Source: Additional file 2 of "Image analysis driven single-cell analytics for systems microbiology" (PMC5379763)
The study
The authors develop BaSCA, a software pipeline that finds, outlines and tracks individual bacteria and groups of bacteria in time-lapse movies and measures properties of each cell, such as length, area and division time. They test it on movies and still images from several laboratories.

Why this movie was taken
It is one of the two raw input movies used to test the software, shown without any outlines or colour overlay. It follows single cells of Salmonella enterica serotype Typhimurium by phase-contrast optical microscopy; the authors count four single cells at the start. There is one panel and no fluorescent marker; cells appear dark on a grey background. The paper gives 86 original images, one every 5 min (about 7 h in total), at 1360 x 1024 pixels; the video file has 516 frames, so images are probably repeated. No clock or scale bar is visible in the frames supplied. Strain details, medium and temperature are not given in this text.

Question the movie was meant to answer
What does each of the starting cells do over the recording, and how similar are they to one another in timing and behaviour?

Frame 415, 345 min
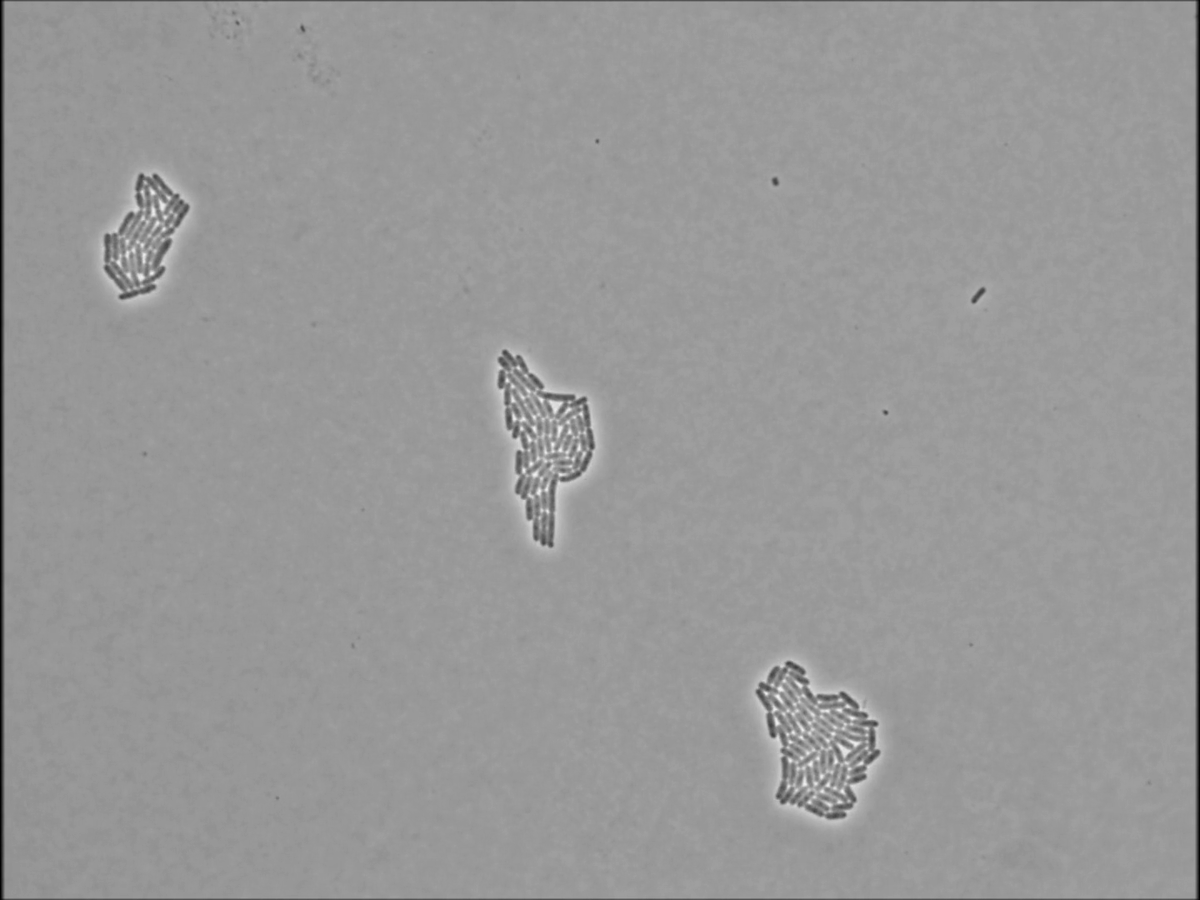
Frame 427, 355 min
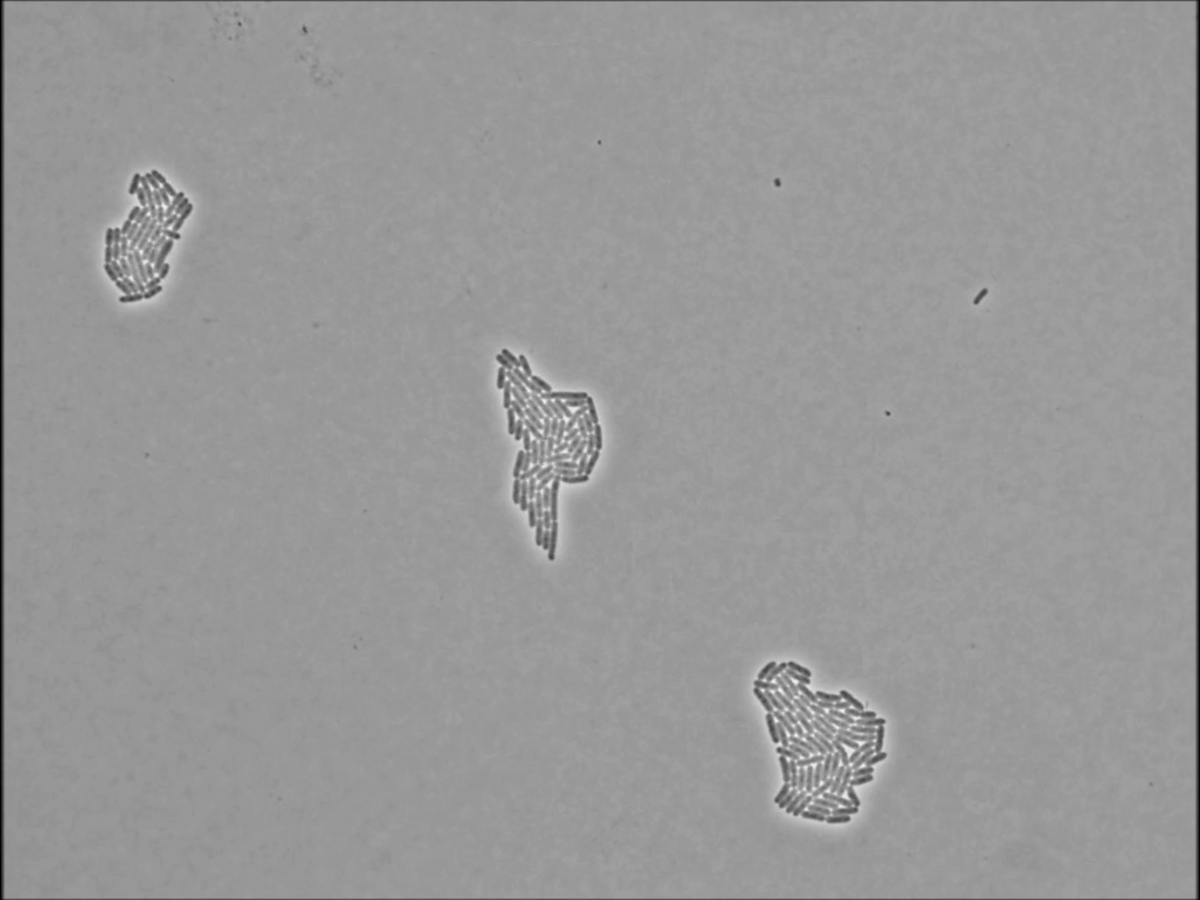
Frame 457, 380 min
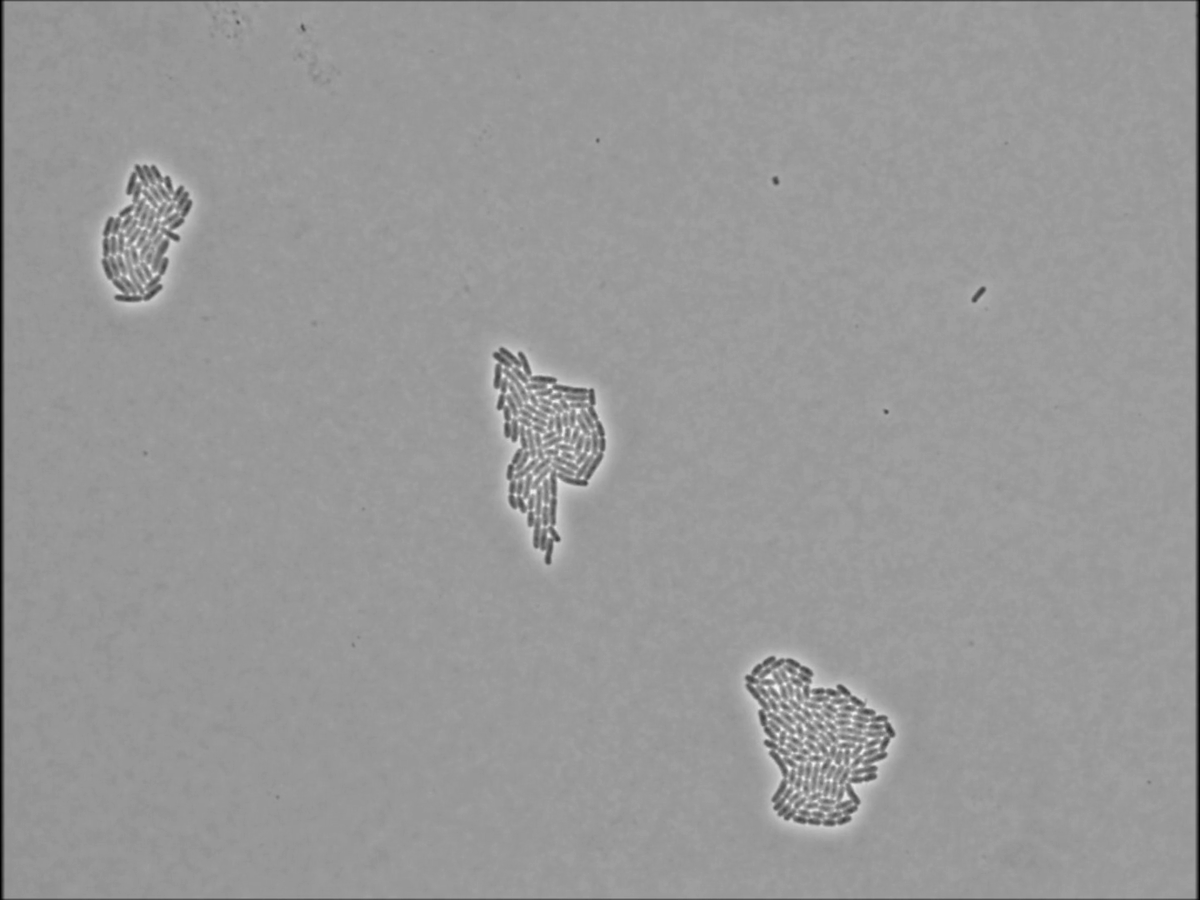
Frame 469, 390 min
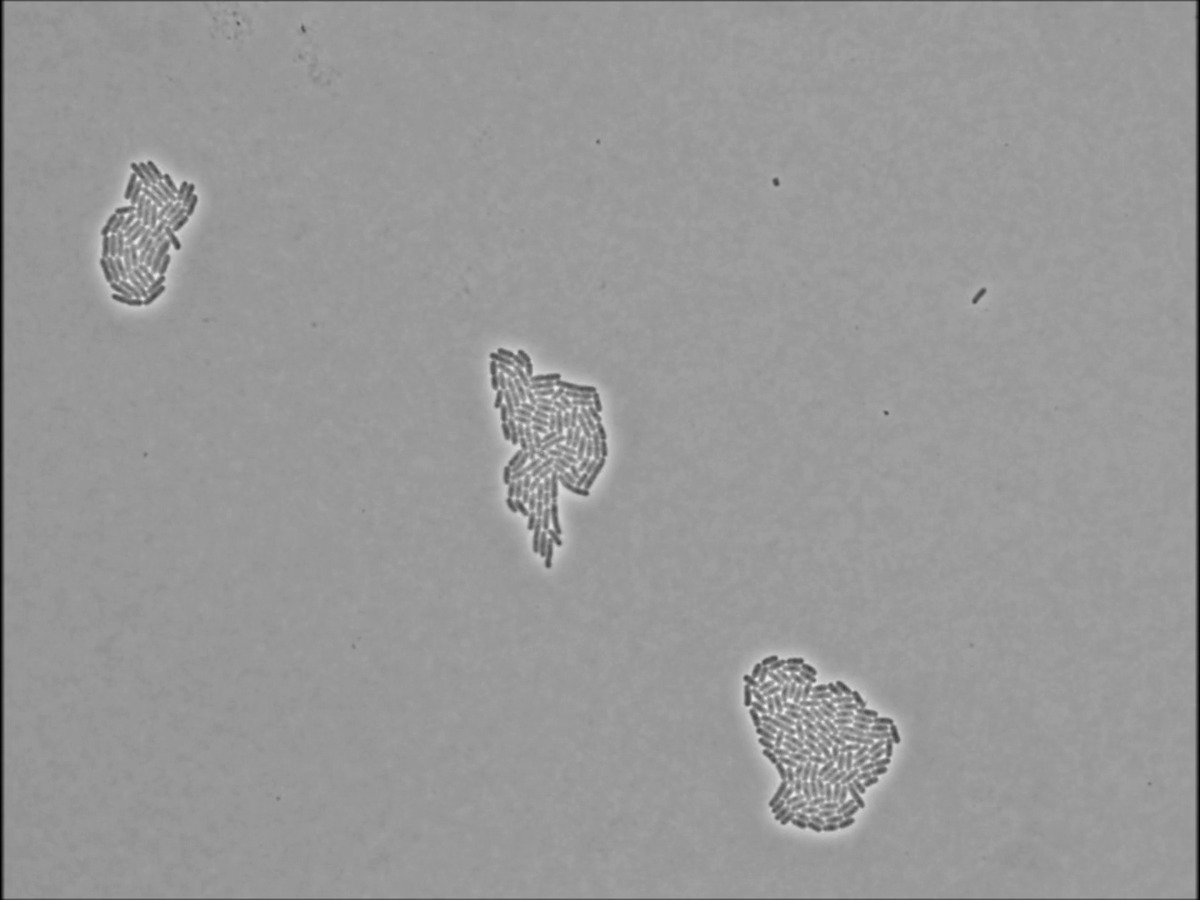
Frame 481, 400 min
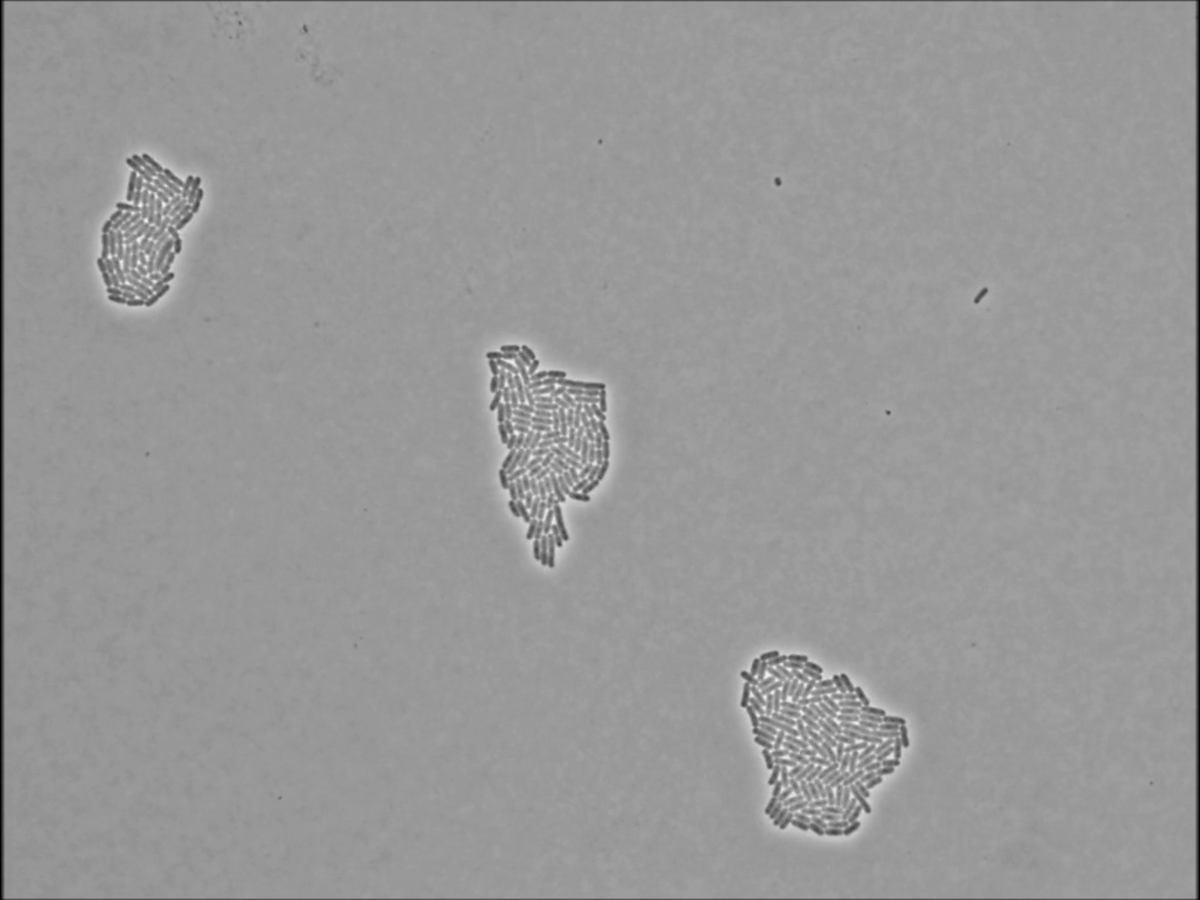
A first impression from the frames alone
Division waves keep their 40-50 min spacing although 15 min of growth is lost. The left clone divides at about 345-355 min and again mainly from 395 min, so the whole pause falls inside one cycle that still lasts about 45-50 min. The lowest clone divides at about 325-330, 360-375 and 410-420 min, and ends as mostly short cells. If each cell had to add a fixed length before dividing (the adder rule known from other bacteria), the lost growth should delay the next division. On-time waves of shorter cells look more like a division process that keeps running for about one cycle independently of elongation. This is inference from waves in crowded clones, not from tracked cells.

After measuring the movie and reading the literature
Salmonella keeps dividing while growth nearly stops
When three Salmonella clones almost stopped growing for about 20 minutes, two of them kept dividing clearly faster than they grew; cycles became somewhat longer than in the generation just before, by less than the growth lost in two of the three clones, and cells divided at a shorter length.

Several tests the claim needs could not be done: no marker shows DNA or the septum, the cause of the pause is not recorded, no clone escaped it, and individual tracks were not checked by hand. The one independent movie was inconclusive.

Late in the recording all 3 clones nearly stop growing. Area growth drops from about 0.9 to about 0.2 per hour between 355 and 375 min, and about 14-17 min of growth is lost. During these 20 min the lowest clone goes from 75 to 115 cells on 10% more area, and the centre clone from 65 to 82 on 9% more. The left clone, which had just divided, shows no clear uncoupling (45 to 50 cells, 8% more area). The wave of short cells is plain by eye and in the authors' overlays.

Did division stay on time? The first reader's times are right, but the answer depends on the comparison. From the authors' generation colours, the left interval across the pause (51 min) and the lowest clone's first (47 min) lie inside their earlier ranges. The lowest clone's next interval (54.5) and the centre's (55) do not. In my tracks, all 5 pause-spanning cohorts last longer than the cohort just before: left 54 against 45 min, low 49-50 against 42, centre 51-58 against 40. However, 4 of 5 overlap a smaller, still earlier cohort. Added length is lower in 5 of 5, by about 14-27%.

A timer untouched by growth predicts no delay, and a fixed added length predicts no shrinkage. The fixed-length prediction is too long in 5 of 6 cohorts and right in 1 of 6, on cohorts chosen partly by division time. The middle reading fits best: cells near division finish, younger cells wait somewhat, and the remaining lost growth shows as shorter cells. This is reductive division during brief growth inhibition; the commitment step is inference.

Several measurements count against a strong claim. Size was falling before the pause and growth was slower afterwards. Left newborns at 365-385 min were long (n=10). The paper's mean division time in generations 7-8 is no longer than in generation 4. Multi-SalPhase has a similar pause, but cells rose 10% against 6% area with size already declining.

The passages I read do not mention the pause, while Fig 17 and Table S3 contain its pooled outcome. Figs 12, 13, 15 and 16 were not opened. The nearest opened paper is a model of division favoured over growth in a downshift. This is a new case of a known kind.

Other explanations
1) Division timing independent of elongation for about one cycle (first reader): 0.15. For: 2 of 4 pause-spanning wave intervals lie within the earlier range; Table S3 division time of gen 7-8 (0.83, 0.81 h) is no longer than gen 4 (0.82 h). Against: T longer than the preceding cohort in 5 of 5; centre interval 54.6 and low 54.5 min.
2) Gradual size decline and slowing growth (crowding or nutrient use), the pause adding little: 0.12 alone, very likely contributes. For: Table S3 division length falls from gen 4 on; left added length 19.3->15.6 before the pause; slower growth afterwards. Against: 40 new cells on 10% more area in 20 min in the low clone.
3) Strict adder or sizer in length: 0.05. For: low late cohort fits. Against: added length lower in 5 of 5.
4) Timestamp error, images bunched: 0.03. Against: peak rise in cell number per image in the low clone is 16-17%, as in its previous wave (15-18%). Tested in one clone only.

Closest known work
Nearest opened paper: PMC10163005 (passages), a theory in which bacteria favour division over growth on nutrient downshift, with added volume and interdivision time both falling. Same: added size falls and division outruns growth. Differs: E. coli model of nutrient shifts; here Salmonella, an unplanned brief pause, and cycles that lengthen. What is left as new: only this instance, with tracked numbers.
PMC6918070 (abstract opening only): B. subtilis replication initiation during physiological transitions; related question.
PMC11263347 (abstract opening only): flow alters growth and division in attached E. coli; lead only.
PMC8557071 (abstract opening only): bacterial movie analytics; not checked for this movie.
Established knowledge, not opened: classical S. typhimurium shift experiments (1958) and reductive division on entering starvation.

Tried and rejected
First segmentation over-split, replaced by a merged watershed checked by eye in four images. First tracking run returned nothing, redone. Cohorts chosen partly on division time gave short baselines (low 37 min), replaced by birth-defined, censoring-aware cohorts with earlier frames; the adder prediction was not rerun on these. 89 of 986 tracks were lost. Multi-SalPhase segmentation is unreliable after about 250 min, so its later size drop is not used. The authors' tracking also contains errors, such as one left-clone object kept at an early generation.

